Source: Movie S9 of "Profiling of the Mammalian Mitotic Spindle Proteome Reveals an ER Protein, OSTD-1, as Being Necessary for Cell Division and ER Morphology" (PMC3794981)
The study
The authors take proteins found in the mitotic spindles of mammalian (CHO) cells, deplete the Caenorhabditis elegans counterparts by feeding RNAi, and look for effects on early embryos. They then film embryos depleted of one of them, OSTD-1, the worm ortholog of RPN2/ribophorin II, a transmembrane endoplasmic reticulum (ER) protein of the OST complex, which acts in N-linked glycosylation.

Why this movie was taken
It is an example of an early embryo after ostd-1 RNAi (worms fed for 48 h), to be compared with an untreated control in a separate movie. The embryo expresses SP12-GFP, a marker of the ER, shown in greyscale (brighter means more marker). Single panel, spinning disk confocal time-lapse, cropped; embryo dissected in Shelton's Growth Media and mounted on an agar pad. Images were taken every 10 s; 145 frames would be about 24 min if none were dropped. No clock, scale bar or orientation label is visible in the frames supplied.

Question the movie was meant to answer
How is the ER distributed in an OSTD-1-depleted embryo, and does this change over time during the cell cycle?

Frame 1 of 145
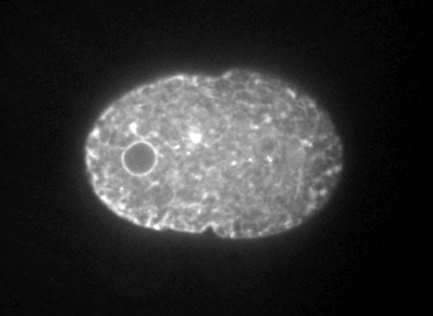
This is a one-cell *C. elegans* embryo, whose ER is a continuous membrane network running from the cortex to the envelopes of the pronuclei. SP12-GFP marks that network. In normal embryos the ER is fairly dispersed in interphase, then gathers into sheets and clusters around the spindle and at the cortex as mitosis begins, and disperses again afterwards. OSTD-1 belongs to the ER complex that adds N-linked glycans to proteins, so the experiment asks whether ER organisation, and its cell-cycle remodelling, depends on it.

The embryo is still before mitosis. A pronucleus sits near one end with an unbroken envelope that excludes the marker from its interior, and opposing indentations near mid-length are probably the pseudocleavage furrow, made by actomyosin as the zygote polarises. If so, this is probably the oocyte pronucleus at the anterior end; a faint round area toward the other end might be the sperm pronucleus, out of focus.

The ER already looks uneven: a mottled mesh carries scattered bright clumps, one by the pronucleus and a larger one deeper in the cytoplasm, with strands joining the envelope and dense patches along the cortex. Some patchiness also occurs in normal zygotes, so one frame without the control cannot assign the clumps to OSTD-1 loss.

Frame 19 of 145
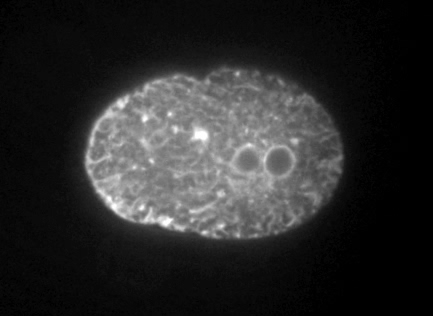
The pronuclei have met in the posterior half, just before mitosis, so sperm-derived microtubules are probably still working without OSTD-1. The oocyte pronucleus first creeps away from the anterior end, covering under a tenth of the embryo's length in the first minute. It then speeds up, crossing about a quarter in roughly a minute to reach the sperm pronucleus, which barely moves; they touch after about 2.5 min. In other *C. elegans* zygotes, dynein drives this fast phase, hauling the oocyte pronucleus along microtubules toward the sperm centrosomes. The meeting site supports the earlier anterior–posterior assignment.

Both envelopes still exclude SP12-GFP, so neither has visibly opened. The furrow becomes shallower on one side after the meeting, as expected when pseudocleavage relaxes.

The large ER clump stays put as the pronucleus passes, making it a lasting membrane accumulation rather than a moment of patchiness. The untreated zygote filmed as the control has only small foci at this stage, so the clump may reflect OSTD-1 loss, although each movie shows one plane of one embryo. Longer ER strands now run through the anterior cytoplasm and cortex, perhaps an early step in mitotic remodelling.

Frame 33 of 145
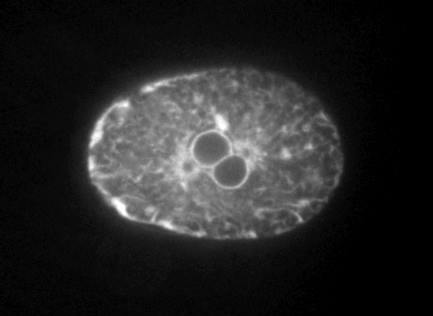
The joined pronuclei are centring and rotating, which sets up the first spindle along the anterior–posterior axis. In a little over two minutes the pair moves from about two-thirds of the way along the embryo to near its middle, while the line joining the pronuclei turns by about 50°. Two ER-free spots ringed by radiating ER almost certainly mark the centrosomes; by the end they flank the pair, nearly on the long axis. In other zygotes, dynein pulling on astral microtubules powers this step, so it evidently still works after ostd-1 RNAi.

ER is gathering along the asters, probably by microtubule-based transport. The untreated zygote does the same, so OSTD-1 loss has not blocked this part of prophase remodelling. ER also collects in thick cortical sheets, mainly anteriorly, that the control lacks: its cortex stays an even mesh of fine strands at this stage. These sheets are therefore a likely effect of OSTD-1 depletion rather than ordinary prophase remodelling. Both envelopes remain closed, and pseudocleavage has largely relaxed.

The large clump now stretches and shifts beside the oocyte pronucleus, so it is deformable membrane rather than a fixed mass, probably pulled by the turning asters or cytoplasmic flow.

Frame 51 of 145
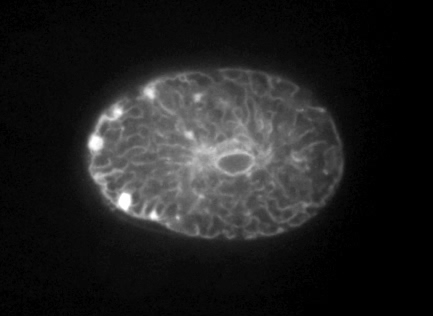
The zygote has finished rotation and is in late prophase or prometaphase, with its asters on the anterior–posterior axis and the pronuclei between them. Within about three minutes the round pronuclei flatten and elongate along that axis, the oocyte pronucleus first. Microtubules pressing in and loss of nuclear volume as the envelopes become leaky could both contribute. The sperm pronucleus stays a sharp lens that excludes SP12-GFP. The oocyte pronucleus blurs into a hazy band over the last half minute, together with the neighbouring aster's clear centre, so it has probably slipped out of focus rather than collapsed.

Fine, hazy ER meanwhile coarsens into long curved strands, many radiating from the asters, as in the untreated zygote, so this mitotic remodelling continues without OSTD-1. The anterior cortical sheets instead contract into compact, rounded clumps. The control has only a mild anterior bias and no cortical clumps at the matching stage, so they are probably an effect of the depletion.

The large internal clump, which had lasted about seven minutes, stretches, fades and leaves this plane; it may be absorbed into the network or out of focus.

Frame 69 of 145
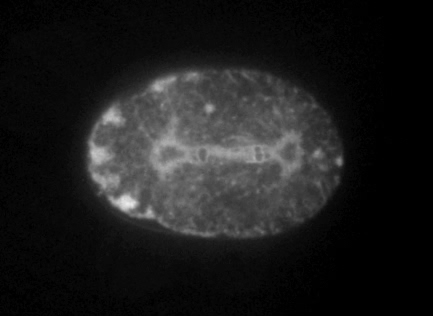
The zygote passes from metaphase through anaphase and begins rebuilding nuclei, all in about three minutes, so bulk chromosome segregation apparently proceeds after ostd-1 RNAi. Both lens-shaped pronuclei lie side by side between the asters, and the membrane between them persists while the spindle lengthens to about a third of the embryo. In the untreated zygote that partition has opened by the same spindle length. In other zygotes a gap forms there 10–40 s before anaphase so the parental chromosomes can mingle [PMC8956289]; here its opening is probably late or incomplete.

The poles then separate from about a quarter to nearly half the embryo's length, the posterior pole first and fastest. The spindle also rocks, tilting by up to about 10° either way, with its direction reversing repeatedly within a minute and a half. Normal zygotes rock through cortical pulling on astral microtubules, so those forces still act. ER membranes sheathe the spindle throughout, and small ER-bounded compartments appear just inside each pole, probably envelope closing around the unlabelled chromosomes. The pole clearings widen, probably as cortical forces stretch the centrosomes.

The long ER strands break down into a fine, granular network, and the anterior cortical clumps loosen into ragged, dimmer patches. The clumps are therefore dynamic and tied to the cell cycle; bleaching could dim them but not reshape them.

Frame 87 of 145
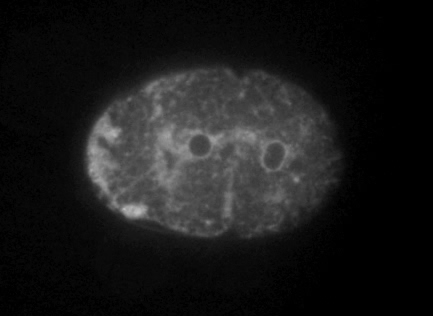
The zygote is dividing into a larger anterior and smaller posterior cell while its nuclei re-form, so telophase and furrow ingression proceed after ostd-1 RNAi. The daughter envelopes round up and expand over three minutes, excluding SP12-GFP, probably as nuclear import resumes. The posterior nucleus first has two lobes lying side by side across the spindle axis, which come together into one oval; both nuclei re-form as single ovals in the control. Two lobes would fit maternal and paternal chromosomes kept partly apart by the lingering membrane between the pronuclei, but the chromosomes are unlabelled.

The furrow starts as a shallow notch on one side, then cuts rapidly almost halfway across, lined by ER; the opposite side only dents. One-sided ingression also occurs in normal embryos. The ER bridge over the former spindle bends and becomes patchy, probably as the furrow displaces it.

The posterior pole clearing flattens into a slit, followed later by the anterior one, consistent with cortical pulling on disassembling centrosomes. ER patches at the anterior pole spread and join, but one compact clump persists beside them, so dispersal is incomplete. The control cortex carries no such patches in telophase, which points to OSTD-1 depletion as their likely cause.

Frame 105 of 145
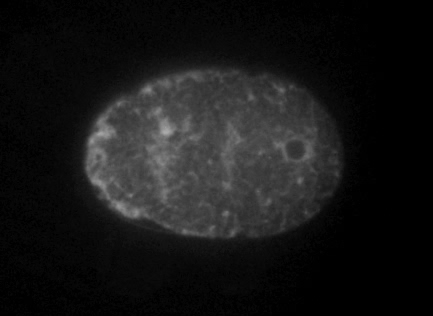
The zygote completes furrowing and becomes two cells, whose nuclei then move away from the new boundary, so this stage also proceeds after ostd-1 RNAi. The ER-lined furrow passes the embryo's midline within about 30 s and spans nearly its whole width by a minute. It later blurs into a hazy band, probably ER against a boundary tilting out of focus; abscission cannot be judged.

Both nuclei first enlarge, their sections growing by about 40% in a minute and a half, fitting continued import. The anterior nucleus shifts toward its cell's centre, while the posterior one passes the centre of its cell and stops a little nearer the posterior pole; centrosome-linked microtubules probably draw both. The posterior nucleus shows indentations on opposite sides about a minute into this interval, so its two earlier lobes had probably not merged fully. Near the end its section shrinks and the anterior nucleus vanishes after a smaller, hazier section. Focal shift explains this better than envelope breakdown.

The interphase ER is now a fine mesh, yet patches remain at the anterior pole and beside the anterior nucleus. The compact cortical clump flattens into a thin, ragged layer, so it too can disperse, although focal change may contribute. The anterior cell keeps more clustered ER than the posterior one.

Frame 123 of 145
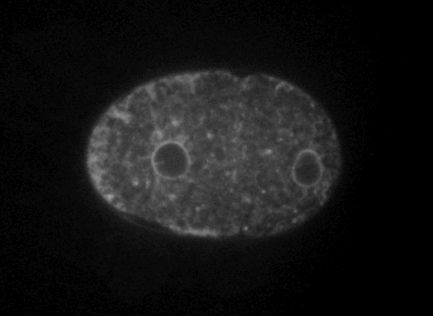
The two cells are in interphase or approaching their next mitosis, and both nuclei reappear together with closed envelopes that exclude SP12-GFP. They return within one 10 s step, as the whole embryo sharpens, so the plane was refocused. This confirms that the anterior nucleus had only left focus, and that the bright patch near it was probably perinuclear ER; the crisper mesh is partly optical too.

The anterior nucleus, near its cell's centre, widens by just under a tenth over the next two and a half minutes, fitting continued import. Late on, longer ER strands gather along its anterior side and a short fold of envelope projects inward, possibly where centrosomal microtubules press on it, or a remnant of membrane trapped when the nucleus re-formed. The posterior nucleus, oval and nearer the posterior pole, is at first as large in section but then narrows by about a tenth, perhaps through focus. If the strands mark early mitotic remodelling, the anterior cell is leading, as in normal embryos.

ER remains mostly a fine mesh with small foci. Anterior cortical patches persist but are looser than the compact mitotic clumps, supporting cell-cycle dependence. The control lacks such patches at the two-cell stage, so even in interphase some of the likely OSTD-1 effect remains.

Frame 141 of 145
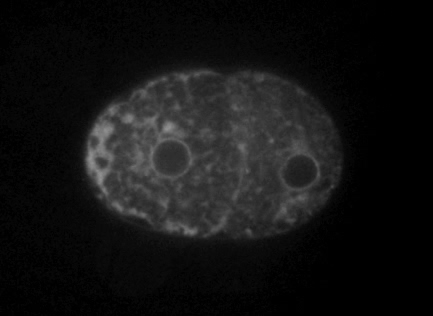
Both cells are approaching mitosis, and the ER is clustering again as it did in the zygote. The anterior cell leads: over about two and a half minutes its fine mesh breaks into coarse clumps and short strands, and its anterior cortical layer thickens into a lattice around SP12-GFP-free gaps, which may hold yolk or other organelles. The plane drifts off the anterior nucleus for over a minute and then returns, but the clumps and lattice are still there afterwards, so they are not just a different slice. Similar patches gather beside the posterior nucleus only near the end. This second round strengthens the link between clustering and the cell cycle. The control's two-cell embryo instead gathers ER mildly around its nuclei and keeps an even cortex, so the heavy clumping is probably due to OSTD-1 depletion.

Neither cell has visibly entered spindle assembly. While the anterior nucleus is out of view, ER radiates from a small clear spot in its place, probably a centrosomal aster. The nucleus returns with a closed envelope, about a tenth wider, its inward fold no longer visible. The posterior nucleus rounds up, enlarges in section and shifts slightly toward its cell's centre, probably by import and microtubule pulling.

The cell boundary now appears as an ER-lined arc bulging into the posterior cell, and its surface notches become shallower, as if the cells are pressing together, although focus may contribute.

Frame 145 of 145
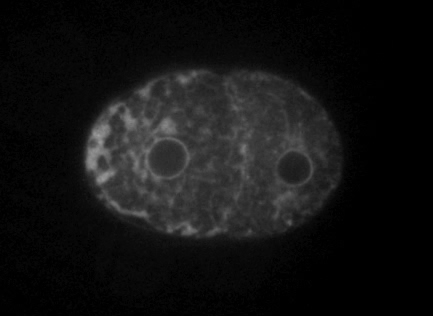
Both cells are still in late interphase or prophase, and the movie ends before either visibly assembles a spindle. In these last 40 s or so the anterior cell carries its ER clustering further. Its polar cortical lattice coarsens into thicker, more separate blocks around the SP12-GFP-free gaps, and the ER along one flank draws into a smooth, continuous sheet. ER therefore seems to be moving from mesh into sheets and clumps, as in the zygote before its first mitosis.

Both envelopes stay closed. The anterior nucleus widens only slightly, within what focus could cause, while the posterior one drifts a little further toward its cell's centre. Patches persist on two sides of the posterior nucleus, perhaps where centrosomes gather ER.

The boundary arc breaks into a patchier, straighter line, so its bulge may have been partly focal. Overall, OSTD-1-depleted ER still cycles between dispersed and clustered. The prominent anterior clumps have no counterpart in the control embryo, so the depletion probably disturbs where mitotic ER collects rather than whether it cycles.

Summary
The ER of this OSTD-1-depleted zygote, marked by SP12-GFP, is a continuous network joined to the nuclear envelopes, and it reorganises with the cell cycle while microtubules and cortical forces move the nuclei. At the start the ER is a mottled mesh with scattered clumps. The pronuclei meet by about 2.5 min, then centre and rotate by about 5 min 20 s, as ER gathers around the asters and into thick anterior cortical patches. By about 8 min the ER forms coarse strands and compact cortical clumps. Metaphase, anaphase with a rocking spindle, and the start of nuclear re-formation follow by about 11 min 20 s, with ER sheathing the spindle and the membrane between the pronuclei lingering. The furrow cuts in mainly from one side from about 13 min and crosses nearly the whole width by about 15 min 20 s. The ER relaxes to a finer mesh by about 18 min, although anterior patches persist. From about 21 min it clusters again, first in the anterior cell, and the movie ends at about 24 min with both nuclear envelopes closed.

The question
Largely answered for this embryo. The ER is uneven and changes with the cell cycle: a mesh with foci before mitosis (frame 1), aster-centred ER and thick cortical patches in prophase (frame 33), compact clumps near frame 51, looser patches after anaphase (frames 69 to 87), mostly fine mesh in interphase (frame 123), and renewed clumping before the second mitosis (frame 145). Cycling therefore continues after ostd-1 RNAi. The untreated control embryo shares the mesh, the radiating strands and the ER around asters and spindle, but lacks the clumps: up to about 12% of the anterior zygote cortex here exceeds twice the embryo's median signal, against none in the control frames sampled. The second ostd-1 RNAi embryo filmed with this marker has similar or larger anterior patches. So the depletion probably diverts mitotic ER into cortical clumps without stopping the cycle. Depleting RIBO-1, another subunit of the same complex, likewise left ER cycling intact but increased cortical ER [PMC3653792]. The comparison rests on one control and two depleted embryos, single focal planes with refocusing, unknown depletion, a dimming signal, and clumps that saturate in the early frames.

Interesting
First, the cortical ER clumps favour the anterior in both cell cycles (frames 33, 87 and 145). The control zygote has a milder anterior bias, with cortical signal about 1.2 to 1.35 times that of the posterior end against 1.4 to 1.7 here, so OSTD-1 loss may exaggerate a polarity already present. The asymmetry is clear, but its cause is uncertain. Quantify it in more control and ostd-1 embryos, with and without PAR-3 or PAR-2.

Second, the membrane between the pronuclei persists at a spindle length by which it has opened in the control (frames 54 to 59). The re-forming posterior nucleus is then two-lobed (frames 71 to 80) and still indented near frame 96. In other zygotes, failure to open this partition keeps the parental genomes apart and gives paired nuclei [PMC8956289]. I am moderately sure the opening is late or incomplete, but a gap or fold outside the focal plane could mislead. Image labelled histone, lamin and an inner nuclear membrane protein in stacks, in control and depleted embryos.

Third, the large internal clump stays put as the oocyte pronucleus passes, then stretches beside the turning pair before leaving the plane (frames 1 to 46). It may be deformable stacked membrane pulled by asters or flow. I am moderately sure it deforms, but not of its structure or fate. Z-stacks, photobleaching recovery and electron microscopy could test this, with partial dynein depletion to test pulling.

